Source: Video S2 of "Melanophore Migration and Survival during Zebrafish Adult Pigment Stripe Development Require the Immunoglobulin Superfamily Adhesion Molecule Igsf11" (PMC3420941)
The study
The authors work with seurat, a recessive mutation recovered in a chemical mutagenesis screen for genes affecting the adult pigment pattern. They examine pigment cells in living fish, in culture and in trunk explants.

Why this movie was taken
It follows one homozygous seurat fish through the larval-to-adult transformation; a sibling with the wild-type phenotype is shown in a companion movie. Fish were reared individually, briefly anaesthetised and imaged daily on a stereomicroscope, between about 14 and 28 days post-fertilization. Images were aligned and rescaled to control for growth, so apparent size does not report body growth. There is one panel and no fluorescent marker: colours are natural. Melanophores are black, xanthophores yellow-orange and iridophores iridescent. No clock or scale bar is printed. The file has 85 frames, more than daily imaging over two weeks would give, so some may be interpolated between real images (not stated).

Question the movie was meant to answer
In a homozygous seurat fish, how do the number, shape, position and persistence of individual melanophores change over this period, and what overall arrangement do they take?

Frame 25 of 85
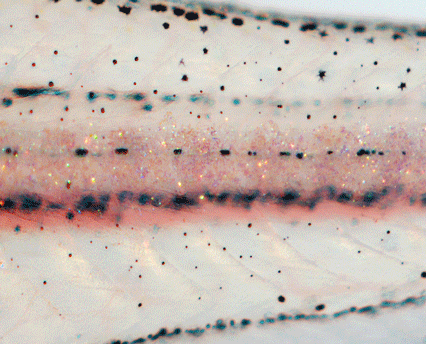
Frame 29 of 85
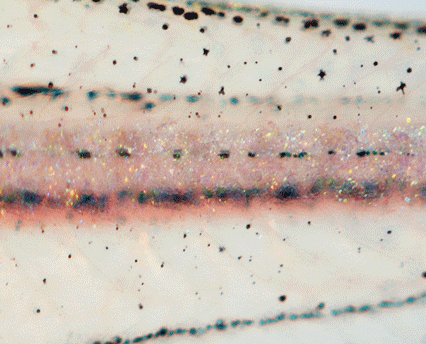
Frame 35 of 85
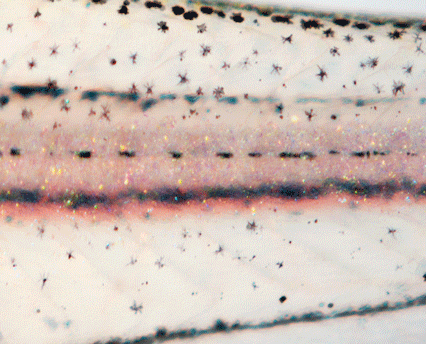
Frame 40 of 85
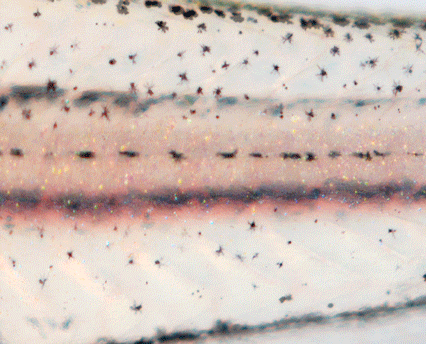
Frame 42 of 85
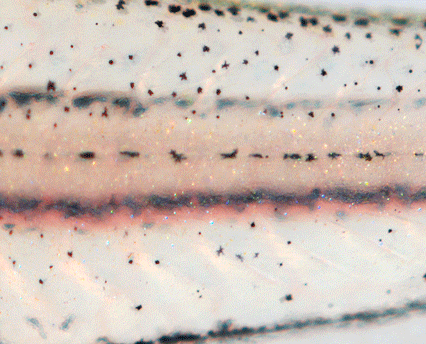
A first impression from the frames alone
Compact dark cells keep appearing inside the iridophore zone, and the first three last for about one daily image. Seen: four isolated round dark spots appear where no melanophore stood nearby. Three are gone, or in the first case hidden, by about the next clear image; the fourth appears only at the end, so its fate is unknown. Many dorsal melanophores persist for days over the same period. Inference: melanophores that melanize in or enter the iridophore territory may be removed quickly, so local exclusion could still work in this mutant although stripes do not form. Established: iridophores are thought to exclude melanophores at very short range (PMC3667786). Alternatives are surface debris, pigment-laden macrophages, masking by iridophore glints, or a cell that moved away.

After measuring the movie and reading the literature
Short-lived black spots in the zebrafish light stripe
In one mutant zebrafish, three dark spots in the future light stripe were each seen in a single image and not in the next; they may be dying pigment cells or their debris, which is already known in this mutant, but what they are was not tested.

First, the limit: what the spots are, and why they go, cannot be tested in these files. There is no melanophore, macrophage or death marker, no depth, and only one image a day.

During the larval-to-adult change the band beside the horizontal myoseptum fills with iridophores and becomes the first light stripe. The first reader noticed four round dark spots there in a seurat fish and suggested that melanophores entering this territory are quickly removed.

The spots are real. The movie holds 15 real images, six frames apart, joined by cross-fades, so the gradual fading is artificial. Three of three spots with a later image are seen in one image only: A at frame 25, B at 55, C at 67; D is in the last image. Copies of B and C inserted into later images were recovered, while the true sites were blank. A may be hidden by glints in its next image. "About one day" is the sampling limit, not a measured residence time.

New flank spots usually last: 34 of 37 dorsal and 21 of 27 ventral were found in the next image, against none of these three. That fits exclusion, but the three were chosen because they vanished and come from one fish, and 3 of 8 automatic hits below the row persisted.

For one of the three, another origin is visible. One image before B, a black ball bulges from the myoseptum row; when B appears about 24 pixels away the ball has left the row, and one image later both are gone. B is very dark at first sight, not pale like a cell beginning to make melanin. I infer a rounded, dying cell or melanin-filled body. Against this, the ball is larger than B, darkness bookkeeping does not balance, and A and C show no source. A melanophore row is present in the zone in all 15 images, though its cells were not tracked.

The wild-type sibling also has one isolated dark spot in the zone, gone by frame 31.

The source paper says seurat melanophores are frequently lost and die, leaving melanized debris, but its figure follows ventral flank cells. Melanin extrusion is described in another mutant, clearance and eventual death of interstripe melanophores in wild type, and short-range inhibition by iridophores is already proposed. What is left as new is the position and brevity of three spots in one fish.

The observation stands; the exclusion reading is untested; ordinary melanophore death or debris is somewhat likelier.

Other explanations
1. Melanophores that differentiated in or entered the iridophore zone and were removed locally (the reader's view), about 22%. For: 0 of 3 seen in the next image against 34 of 37 dorsal and 21 of 27 ventral; iridophores are proposed to act on melanophores at very short range. Against: three spots selected for vanishing, one fish, no marker; 3 of 8 automatic hits below the row persisted; a possible row source for 1 of 3; a melanophore row inside the same zone is present in all 15 real images (its cells were not tracked one by one).

2. Pigment-laden macrophage, about 13%. For: a macrophage carrying fluorescent debris is recorded in this tissue; it would explain sudden arrival and exit. Against: nothing visible separates it from debris.

3. Surface dirt, about 10%. For: sudden, sharp, one image; B is neutral black. Against: A and D are red-brown like many small melanophores of the same images, though colour fringing may add to this.

4. Masking or a moved live cell, about 5%. Inserted copies stay detectable, but glints could hide A at 31. Movement is limited in seurat, and I saw no new spot near B or C in the next image.

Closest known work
Nearest: PMC3420941 (source, opened). Same: this mutant and movie, frequent melanophore loss and melanized debris. Left as new: only the position and single-image duration of three spots in the iridophore zone of one fish.

PMC4764569 (opened in passages): wild-type interstripe melanophores are cleared, many by joining stripes, and some remaining there eventually die (citing earlier work); clearance needs airinemes and Notch. Same: loss from the interstripe. Differs: not seurat.

PMC3667786 (opened in passages): a very short-range inhibitory effect of iridophores on melanophore localization is proposed, and some early larval melanophores along the myoseptum disappear from view as iridophores and xanthophores become abundant. Same zone. Differs: wild type and other mutants; it also finds more melanophore death where iridophores are missing (ltk).

PMC2776513 (opened in passages): melanin fragments and extrusion bodies in bnc2 mutants. Same kind of dark body; different mutant.

PMC4853480 and PMC5155543 appeared in search listings only and were not opened.

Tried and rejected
- Automatic counting of all zone spots: at low thresholds glints and texture gave many false hits, and B was missed; at darkness 30 the hits below the row persisted in 3 of 8 cases, which does not support a clean exclusion. Zone spots were also checked by eye.
- Interpolation as the cause of the spots: rejected, because each is strong in a real image.
- Darkness bookkeeping for the row cluster: 12521, 17953, 8420, 6472 at frames 43, 49, 55, 61, with 2420 at B's site at 55. The loss is far larger than B and image contrast changes, so it does not show that the ball became B.
- One script to show vanished flank spots returned nothing; the statistics and insertion test were rerun, the montage was not, so the vanished flank spots were not checked by eye one by one.
- Colour as proof of cell type: not decisive.

